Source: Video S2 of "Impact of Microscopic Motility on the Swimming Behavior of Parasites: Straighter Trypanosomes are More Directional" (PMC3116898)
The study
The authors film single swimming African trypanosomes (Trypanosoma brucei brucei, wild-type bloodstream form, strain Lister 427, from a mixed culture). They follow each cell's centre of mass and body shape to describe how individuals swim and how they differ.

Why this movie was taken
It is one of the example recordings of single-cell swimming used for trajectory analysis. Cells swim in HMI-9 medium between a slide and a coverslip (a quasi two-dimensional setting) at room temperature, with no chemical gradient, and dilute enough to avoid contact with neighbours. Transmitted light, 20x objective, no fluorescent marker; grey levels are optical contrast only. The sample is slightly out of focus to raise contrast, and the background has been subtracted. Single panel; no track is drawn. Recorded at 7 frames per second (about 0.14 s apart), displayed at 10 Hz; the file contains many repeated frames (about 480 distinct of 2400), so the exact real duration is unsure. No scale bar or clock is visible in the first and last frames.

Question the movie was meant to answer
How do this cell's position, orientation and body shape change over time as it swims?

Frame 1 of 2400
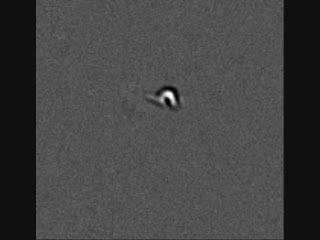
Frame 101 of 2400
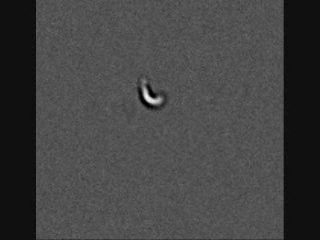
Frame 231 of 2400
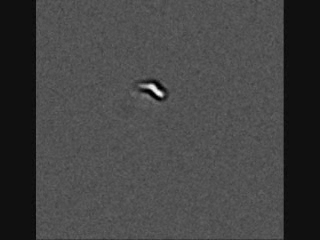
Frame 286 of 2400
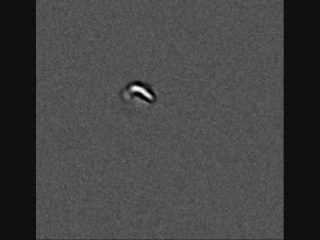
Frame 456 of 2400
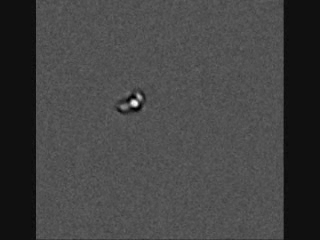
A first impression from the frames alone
A persistently bent cell stays confined: strong reshaping, almost no net travel. Seen: the body is hooked, arched, L-, C- or U-shaped in nearly all sampled frames and close to straight in only a few (for example 137, 1780, 2053). The centre never gets further than about 1.6 body lengths from its start and ends about a third of a body length from it. There is no gradient, neighbour or obvious obstacle. Established: inertia is negligible, so net travel needs thrust directed along a fairly stable axis. Inference: poor directionality and a short end-to-end distance may share a cause, such as a more flexible body, a different flagellar waveform or less roll. Average extension could then separate tumbling cells from persistent ones. Within this cell, single straightenings do not start runs, so the link would lie in the long-term average rather than in each moment.

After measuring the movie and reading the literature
Bent trypanosome writhes in place without going anywhere
One swimming sleeping-sickness parasite keeps bending and turning but stays within about two body lengths of its start; the source paper already reports that such tumbling cells are more bent, although its four example films do not show that shape difference when measured.

The film shows a trypanosome that works hard and goes nowhere. This rests on one cell. Its centre travels a path of about 980 pixels, yet is never more than 53-59 pixels from its start and ends 10-11 pixels from it, about 1.6-1.8 and 0.3 body lengths. The mean squared displacement exponent is 0.78; the same tracker on the persistent walker in Video S1 gives 1.78, so the method can see directed swimming. No fixed anchor point was found.

The first reader's description of the shape is right in kind but overstated. Hooks and arches are plain. However, the visible body is close to straight (ratio above 0.9) in 36-45% of 600 frames, and its visible length varies about twofold because parts tilt out of focus or are too faint. Synthetic cells show that the measure reads high but keeps the right order. Straighter spells in this cell do not go with greater travel (41 windows).

The proposed link between bending and poor direction is the source paper's headline. The title states it, the movie is captioned as a tumbling walker, and Fig. 4 gives mean extension 0.60 for persistent and 0.38 for tumbling cells. The authors infer a threefold rigidity difference but say stiffness must be measured directly. The comparison across cells was thus already done.

The example films do not reproduce it: 0 of 2 comparisons. The tumbler reads straighter at 20x (0.86-0.91 against 0.75-0.83, six of six settings with the drawn track filled in) and at 60x (0.71-0.74 against 0.62-0.65). These are one cell per film, the fast clips probably last only about 0.6 s, and a faint flagellar tip may be lost more often in S2. They cannot overturn a population histogram, but these films alone do not support bentness as the cause. Fig. 5 adds that even the modes are hard to tell apart over 9 s.

The cause is untested here, because beat direction, roll and stiffness cannot be read from this film. Other papers offer a mechanism. Trapped tumblers writhe while persistent cells rotate; simulated opposing waves reproduce tumbling; in insect-stage cells rotation goes with directionality; and a stiff species, T. congolense, mostly tumbles. From these I infer lost thrust coordination and roll as the likelier cause (about 50%), with softness a live rival (about 25%). The finding is real, ordinary and already published.

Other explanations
1) Softer body gives both bending and poor direction (the authors' proposal; about threefold rigidity difference assuming equal energy use). FOR: mean extension 0.38 tumbling against 0.60 persistent in the paper's histograms. AGAINST: stiffness not measured, and the paper asks for direct measurement; example films show the opposite order in 2 of 2 comparisons. About 25%. 
2) Cell-cycle stage or width: persistent walkers are wider on average. FOR: Fig. 3b. AGAINST: distributions overlap; not testable in S2. About 10%. 
3) Surface attachment. FOR: stays local. AGAINST: no fixed high-occupancy point, and the centre wanders up to 1.6-1.8 body lengths. About 5%; brief sticking is not excluded. 
4) Bent shapes are mainly tilt or defocus. FOR: projected length varies twofold and the ratio falls with visible length (rho -0.58). AGAINST: hooks and arcs are plain in long projections (median 0.84). Explains much of the variation, not the existence of bends; about 5% as a full explanation. 
5) Drift or splicing. No evidence. About 1%.

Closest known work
Nearest: PMC3116898 (source, opened in full): the same claim, with the proposed comparison across cells already done. Left over here: only a within-cell null (1 cell) and the reversed order in the example films (2 comparisons). 
PMC4180810 (passages opened): same two classes; trapped persistent cells rotate, tumblers writhe; concerns rotation, not extension. 
PMC4288712 (passages opened): simulated counter-propagating waves reproduce tumbling; a model, different cause. 
PMC4752354 (passages opened): tumblers kept within a 25 micrometre circle; stiff T. congolense mostly tumbles; compares species, not cells of one culture. 
PMC3499580 (passages opened): 26% persistent swimmers in HMI-9, about 90% in infected blood; environment rather than a fixed cell property. 
PMC5308837 (passages opened): chirality and rotation give directional swimming; insect stages. 
PMC12136433 (passages opened): simulated stiffer body lowers speed and rotation; no tumbling-class comparison. 
PMC3358310 (opened; only the citation matched): its abstract gives a two-state run-and-tumble model.

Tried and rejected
A tether to the glass (no fixed occupancy maximum). An earlier occupancy test with a large mask read near 1 because the mask included the halo and was discarded. Coupling of straightening to travel within the cell: none in S2, nor in S1 (rho 0.16, p 0.37). S1's drawn track as the cause of its lower ratio: filled in, the difference remains. Splicing or repeated frames: none found. One script returned no output and was rerun in parts. No micrometre values are claimed, as no scale is given.

